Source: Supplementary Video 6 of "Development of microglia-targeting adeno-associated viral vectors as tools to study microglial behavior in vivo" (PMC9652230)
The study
The authors build AAV vectors meant to express genes in mouse microglia, using an Iba1 promoter plus target sites for miR-9 and miR-129-2-3p, and test where they express and whether they can be used for live imaging.

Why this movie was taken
It belongs to the test of the vector carrying the calcium indicator G-CaMP7.09, injected into the mouse cerebellum at least one week earlier. It is a single greyscale view of the granule cell layer in a living, acute sagittal cerebellar slice, by spinning-disk confocal. Bright areas are G-CaMP fluorescence, which rises with intracellular calcium; brightness can also change if a structure moves or shifts focus. The authors could not tell whether neighbouring bright structures belong to one cell or several. Images were acquired every 2 s and play at 30 frames/s (60 times real time). No clock or scale bar is visible in the first and last frames. The legend mentions no ATP application for this clip.

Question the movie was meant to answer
Do the G-CaMP-positive structures change in position, shape or brightness over the recording, and which ones, if any?

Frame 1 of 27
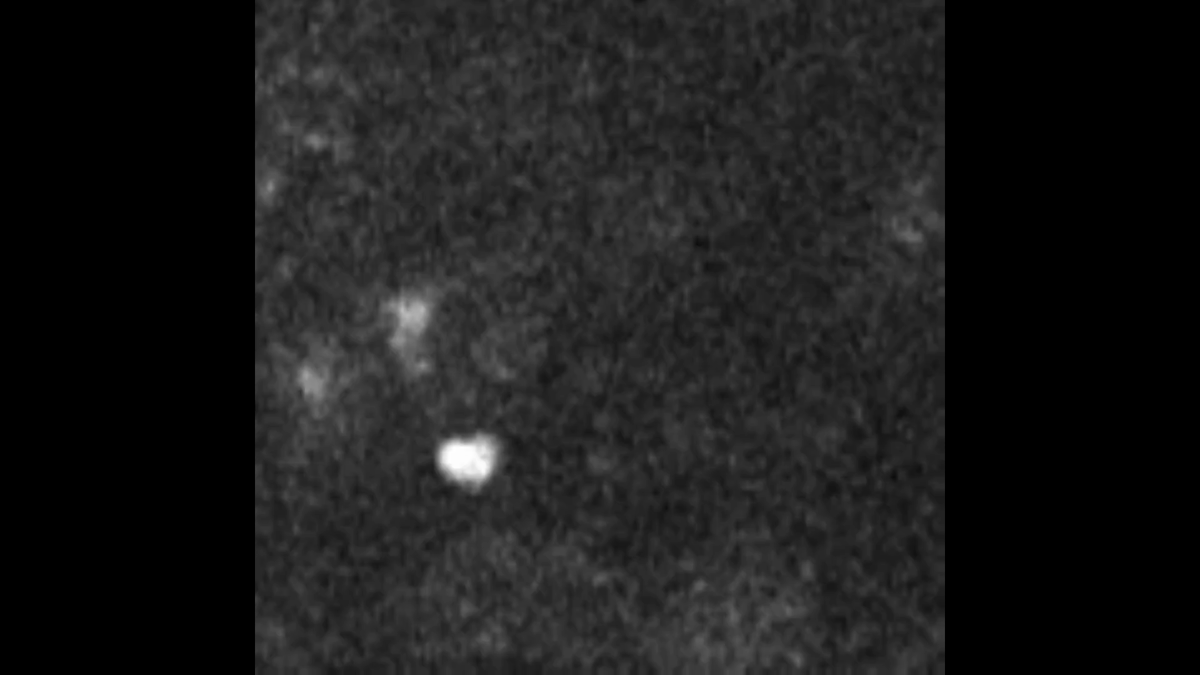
Microglia, the brain's resident immune cells, survey their surroundings by extending and retracting fine processes, while the soma moves far less, although somal motility has been reported for cerebellar microglia in vivo (PMC10198441). Their cytosolic calcium is mostly quiet at rest: in hippocampal slices, spontaneous transients came about once in four minutes per process and were about five times rarer in somata (PMC10791787). Here, an Iba1 promoter drives G-CaMP7.09 in the cerebellar granule cell layer, and miR-9 and miR-129-2-3p target sites are meant to silence the transcript in neurons and other non-microglial cells. With no ATP application mentioned, the recording probes spontaneous behaviour, although slicing itself may have partly activated the cells.

At the start, one compact, rounded structure dominates the sensor signal, with no resolvable processes. It could be a soma, a process seen end-on or a rounded cell fragment; without a scale bar its size cannot decide. Near it lies a dimmer, irregular, elongated structure, with a fainter patch beside that, either processes or parts of cells outside the focal plane. Whether these belong to one cell or several is unknown. The densely packed granule cells are essentially dark, consistent with restricted expression. A single frame cannot separate high calcium from abundant sensor or better focus, so this brightness is only the baseline for judging later changes.

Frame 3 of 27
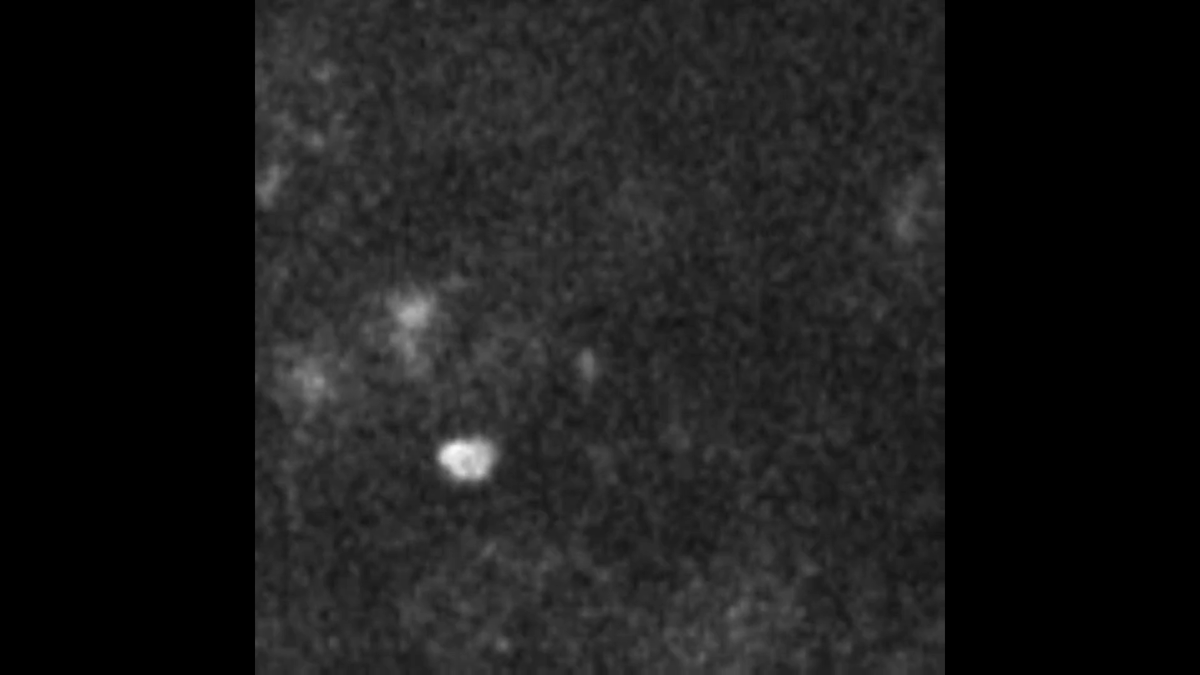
A small, slender structure has emerged from the dark granule cell layer, well apart from the elongated structure. It was absent at the start, barely detectable at frame 2 and clear by frame 3. This could be a microglial process tip moving into the focal plane, or a process already there whose local calcium has risen; two steps of brightening cannot separate these, and its parent cell is not visible.

The compact bright structure stays put, while its outline changes slightly and its signal falls by about a quarter, enough to show uneven texture inside. Calcium returning toward rest fits, and so does a small movement of this structure in depth. The elongated structure and its faint neighbour do not share the decline: the elongated structure looks a little less defined toward its lower end, but its total signal holds within about 4%. Bleaching, a dimmer lamp or a field-wide focus shift would have lowered all of them, so the change belongs to the compact structure itself.

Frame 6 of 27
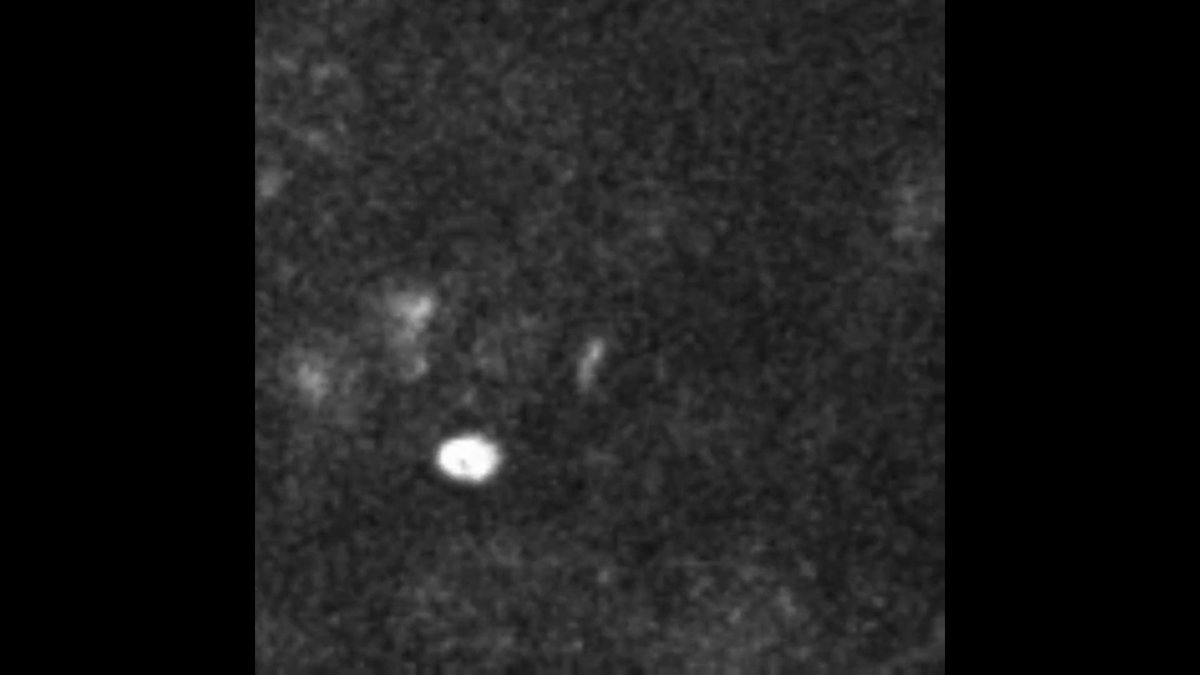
The compact structure's G-CaMP signal rebounds, probably because its cytosolic calcium is rising again. The signal stays near its lower level through frame 4, recovers slightly at frame 5, then jumps by about a quarter and nearly fills the body by frame 6. Both halves rise together; the brightest core lies on the left throughout, as it already did at the start. The body does not move, and its slightly wider outline may just reflect the brighter signal, which now saturates the display. This recovery argues against bleaching as the main cause of its earlier dimming. The elongated structure and its faint neighbour do not brighten in step, so a field-wide focus or illumination change is unlikely, though local movement in depth could still contribute. A small dark spot persists inside, possibly an organelle that excludes the sensor.

The slender structure lengthens into a thin, tilted strand and then brightens. Most of the lengthening comes in one 2-s step at frame 5, at both ends but more at the lower one, while its total signal barely rises; brightening follows at frame 6. Length leading brightness fits a process extending or swinging into focus better than calcium spreading along an existing one, though that is not excluded.

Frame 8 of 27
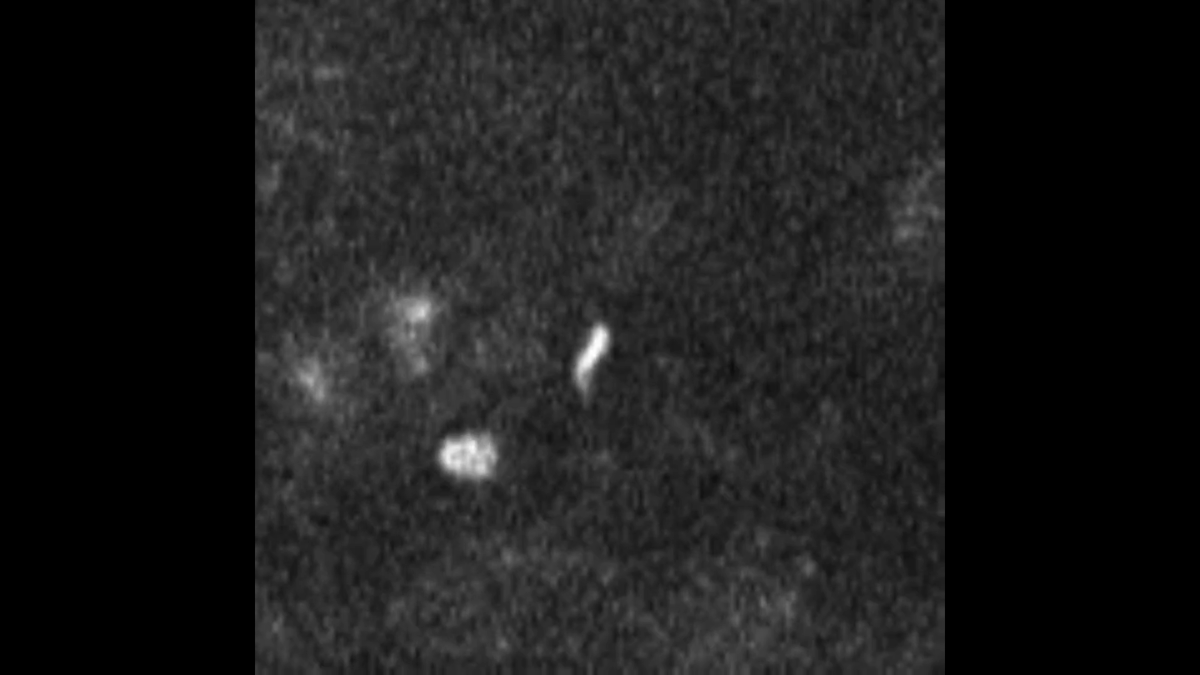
The slender strand and the compact body now change in opposite directions, which is what local calcium control in separate cells or compartments would produce. The strand lengthens by about a quarter at frame 7 while its signal rises only slightly, then its G-CaMP signal nearly doubles in one step at frame 8, along nearly its whole length. The first step suggests that more of the process is extending or entering the plane; the second looks more like a calcium rise, which would also reveal dim ends such as the faint tail at its lower tip. Its crisper edges at frame 8 say little about focus, because the whole field is crisper in that frame.

The compact body holds its rebound through frame 7 and then loses nearly a third of its signal in the same single step, without displacement. Cytosolic calcium falling again, through pumping out of the cell or back into stores, would fit. The elongated structure and its neighbour barely change, so illumination or bleaching cannot explain the opposite changes. One coincident step is weak evidence for independence, however, because a small tilt of the tissue could bring one structure into focus and take the other out. The dark patches in the dimmed body resemble the image noise, so the single dark spot noted earlier is weak evidence for a fixed organelle.

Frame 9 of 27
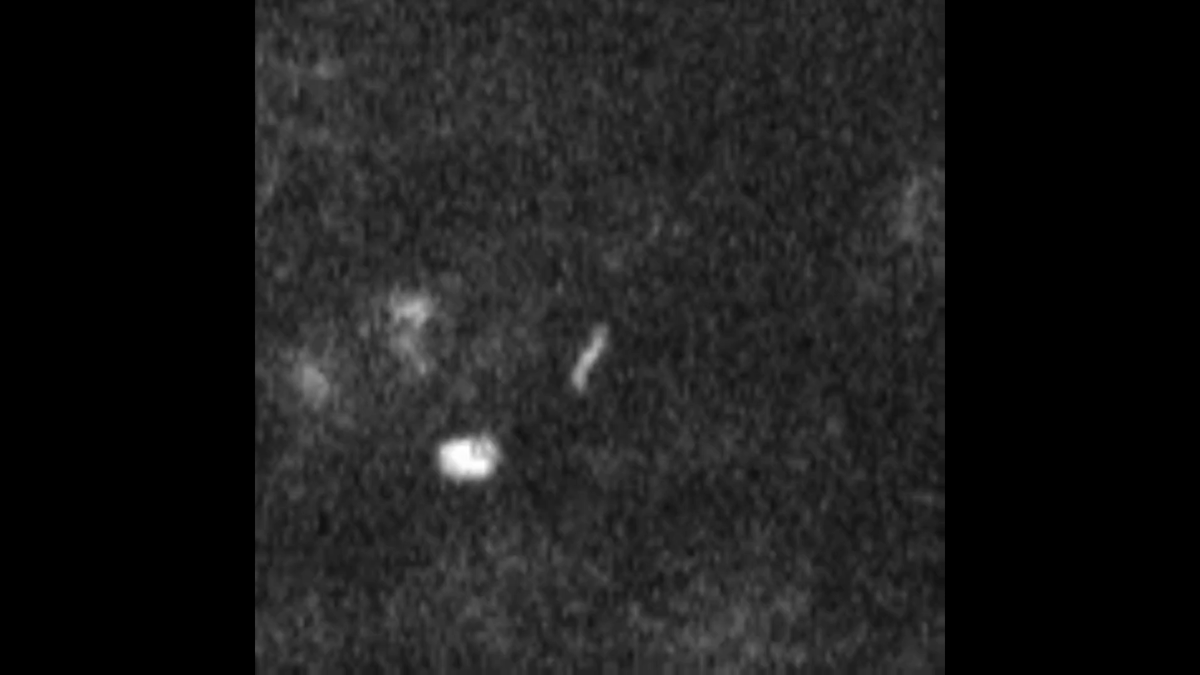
The strand and the compact body swap direction again: the strand's calcium probably falls while the body's rises a second time. The strand loses over a third of its G-CaMP signal in one step along its whole length, returning close to its frame 7 level, yet it keeps most of its length and nearly its place. Retraction would shorten it, so clearance of calcium from a process that remains in the plane fits better. The bright episode therefore lasted a single frame, about 2 s. The faint lower tail disappears with the dimming, and the strand is again as long as at frame 7, so the extra length at frame 8 was probably dim ends being revealed, not growth. It also looks narrower, but a dimmer strand would look narrower in any case, so this does not rule out a small change in depth.

The stationary body brightens mainly on its left and lower sides, leaving the upper right dim and patchy. The earlier rebound was not biased this way, so a preferred site for calcium rises is not established. A persistently thicker or sensor-rich left side, or a body rocking slightly in depth, could produce the same pattern. The elongated structure and its neighbour change little.

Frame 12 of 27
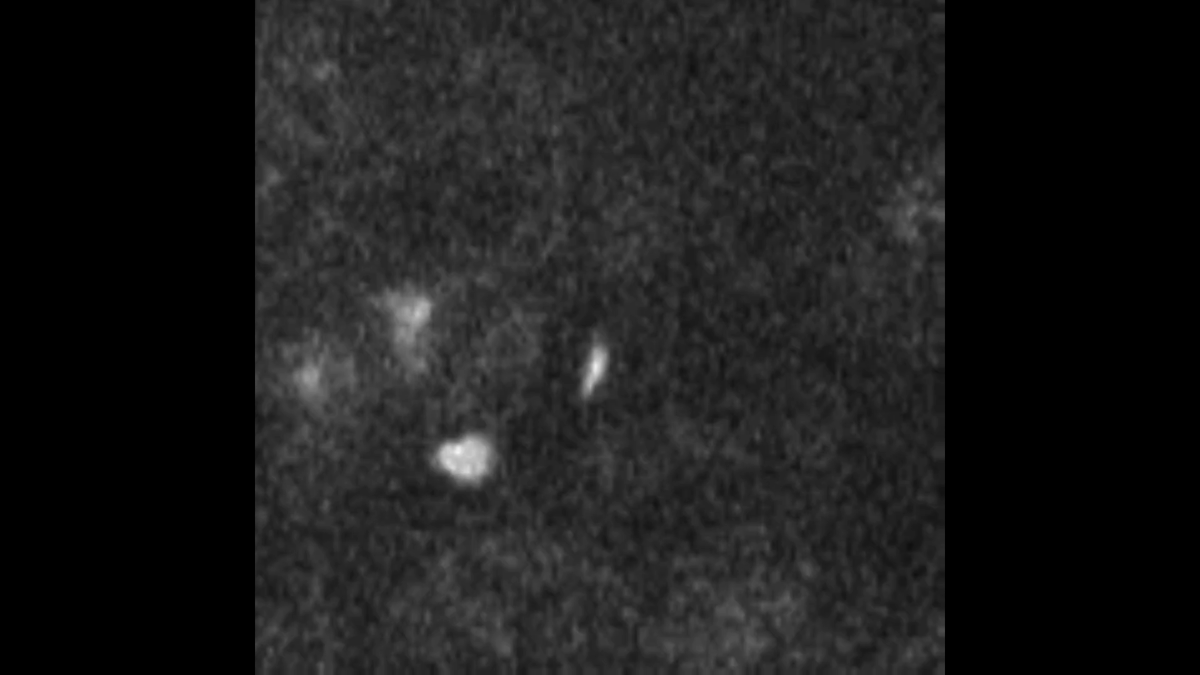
The process, if that is what the strand is, now moves as well as changing brightness. Between frames 9 and 12 the strand slides lengthwise, lower end leading, by about an eighth of its length, and becomes more upright, while the compact body and the elongated structure stay where they were. A slice drifting sideways would have carried all of them, so this is movement of the process itself or a tilt that brings a different stretch into the plane. At frame 11 its lower part broadens and dims while its upper edge stays bright. By frame 12 the middle has brightened, so it looks like a shorter spindle, but dim ends still reach about as far as before: the signal has gathered in the middle rather than the process having shortened. A local calcium rise there fits, as does material shifting along the process.

The compact body's second rebound fades gradually, consistent with calcium clearance. Its centre barely moves, but its signal evens out and its outline becomes rounder, with a small taper on the left. That could be slight surface remodelling or a change in depth. The elongated structure gains a faint side arm at its upper end, too weak to call process growth.

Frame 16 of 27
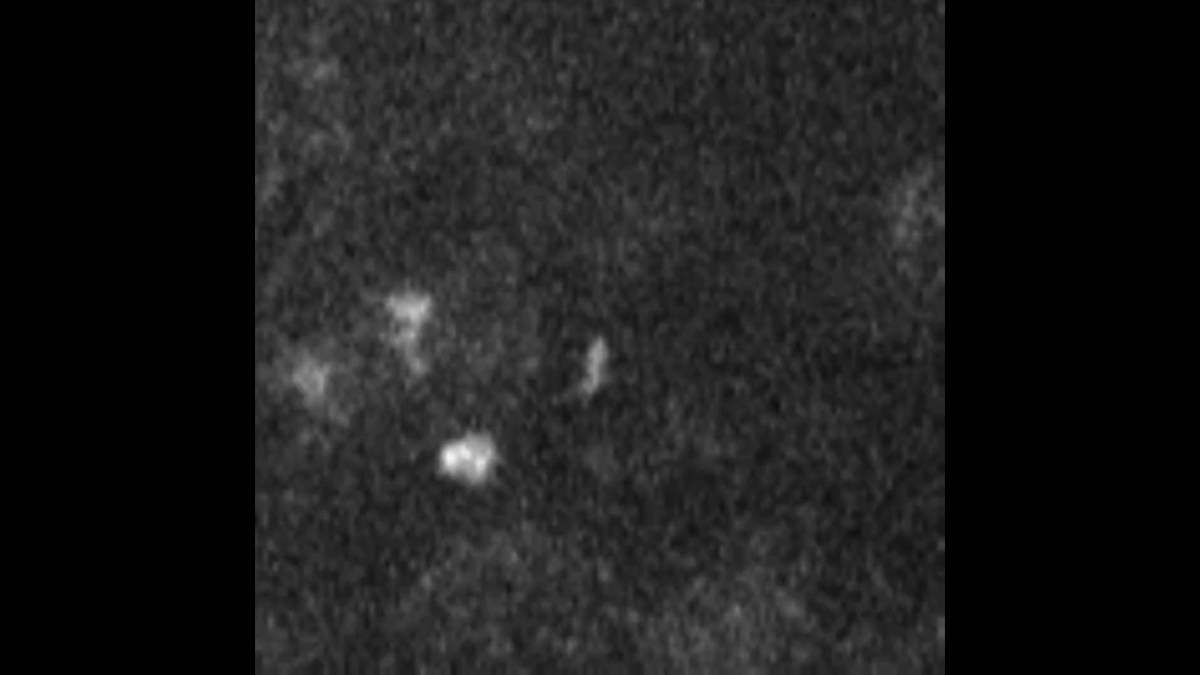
The strand's calcium probably falls again, more gradually this time, as the process stops sliding. The lengthwise shift continues to frame 13 and then ends. The strand reaches slightly further at its upper end by frame 14, as a thin, curved strand, so there is no sustained retraction up to that point. It then loses about a fifth of its signal over frames 14 to 16, becoming shorter and uneven, with a faint foot at its lower end on the side facing the compact body. Clearance of calcium would hide dim ends, but a process leaving the focal plane would look much the same.

The compact body stays in place and its signal has levelled off at about two thirds of its frame 6 level. Its core is again brighter on the left at frames 15 and 16, as in every frame so far. A bias that persists whether the body brightens or fades is more likely to reflect uneven sensor, cell thickness or tilt than repeated local calcium rises. Its internal patches rearrange from frame to frame, too irregularly to identify organelles. The elongated structure keeps a broad head and narrow tail, and the earlier side arm does not grow.

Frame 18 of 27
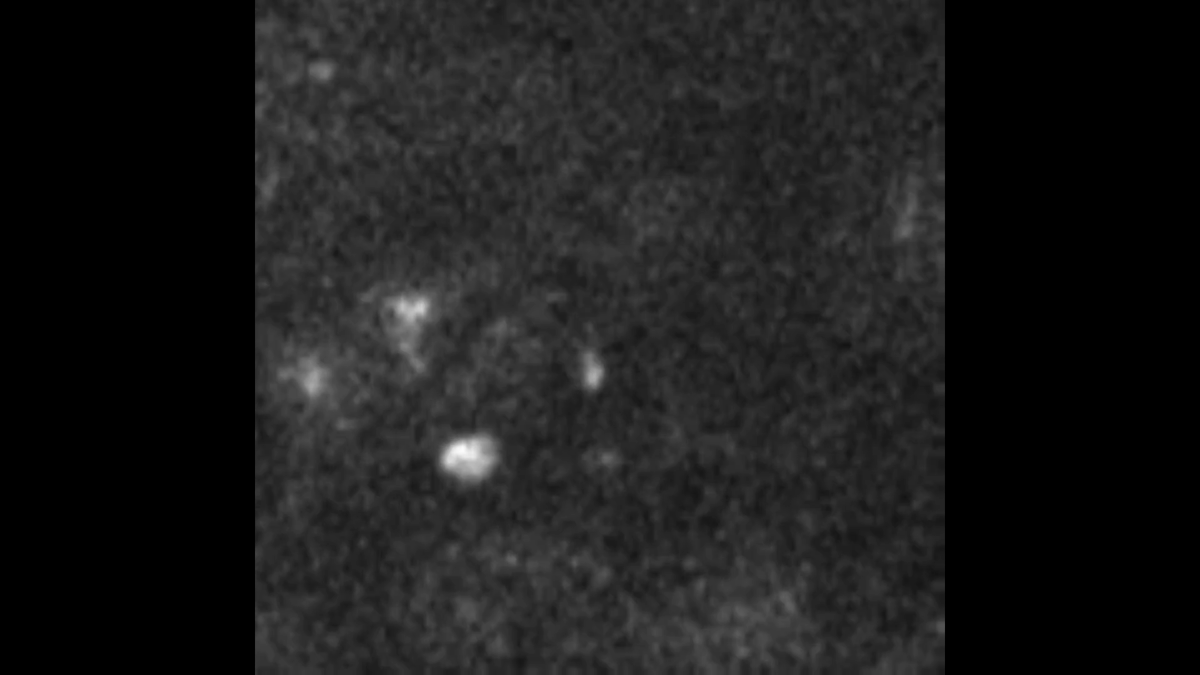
The slender process is probably drawing in or tilting out of the focal plane, because its signal gathers into a shorter segment instead of fading evenly. At frame 17 its lower part brightens into a teardrop while the upper part thins to a faint tail. By frame 18 only a short spindle remains, the foot facing the compact body is gone, and the tilt has shifted so that the upper end no longer leans away from that body. Falling calcium alone could hide the ends but would not turn the axis, so this strengthens the case for movement, perhaps with calcium staying higher in the lower segment.

The compact body holds its position and its left-sided bias, while its outline becomes smoother and its interior more even, with no clear new calcium rise. The elongated structure's tail breaks into a spot and then reconnects, too briefly to call remodelling. A faint patch below the slender process sharpens slightly, possibly another process near focus.

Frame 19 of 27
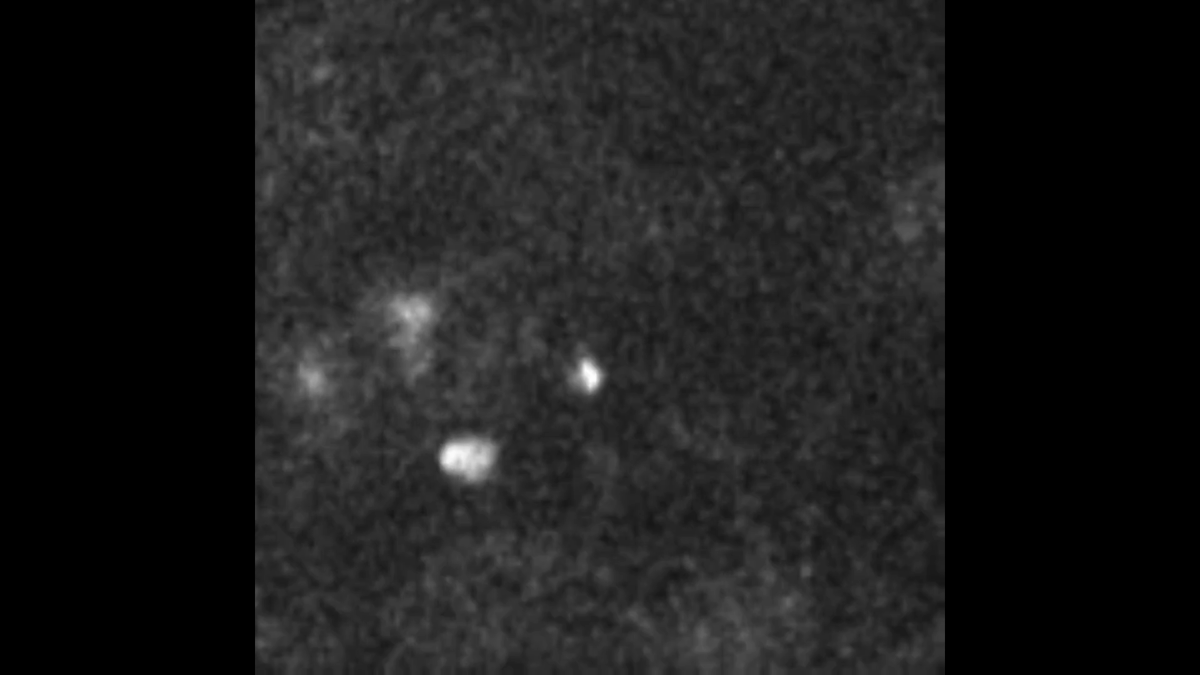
The slender process is still largely in the plane of focus and has probably had a sharp local calcium rise, because its remaining short segment brightens strongly in one step. The segment stays short, so the rise does not reveal the longer strand seen earlier, which fits material having drawn in or the process having turned more end-on. Packing the same sensor into a smaller area would brighten each point but leave the total unchanged; here the total signal roughly doubles and exceeds that of the longer strand at frames 14 to 16. A calcium rise, or sensor-rich material arriving from outside the plane, is therefore needed. Its upper end now leans slightly toward the compact body's side, and a faint shoulder appears on that flank, perhaps a small protrusion or an out-of-focus part of the same process.

The compact body keeps its place and left-sided bias, with at most a slight brightening. The elongated structure looks softer, but its total signal does not fall, so there is no sign of a general loss of focus. The patch below the process loses definition without disappearing; it has been faintly present since early frames, so it is probably a steady, out-of-focus structure.

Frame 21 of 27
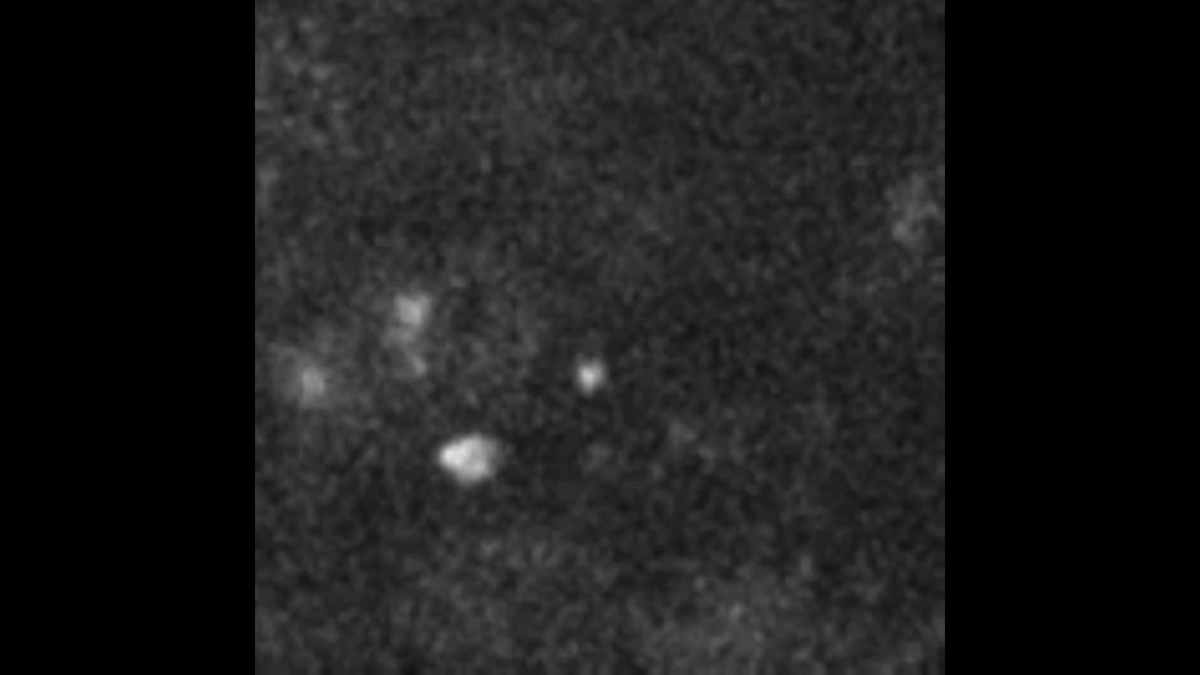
The slender process's brief bright episode ends, probably because its local calcium is falling again while most of the process has drawn in or points through the focal plane. At frame 20 it becomes upright and more compact, and although its core stays bright its total signal has already fallen by more than a quarter. It falls by as much again by frame 21, leaving a small, dimmer, rounded spot. Half the signal is thus gone within 4 s. If packing of material alone had caused the earlier brightening, the still shorter spot should not have dimmed, so either calcium clearance or its own movement out of the plane is also needed. The shoulder vanishes in one step, making it poor evidence for a protrusion.

The compact body stays put. Its left lobe stands out briefly, then its outline smooths to a taper on that side and its signal falls only slightly. The elongated structure briefly shows a forked head, which dims by frame 21. At that last step the body and elongated structure each lose only about 4%, too little for a field-wide focus shift to account for the loss in the slender process.

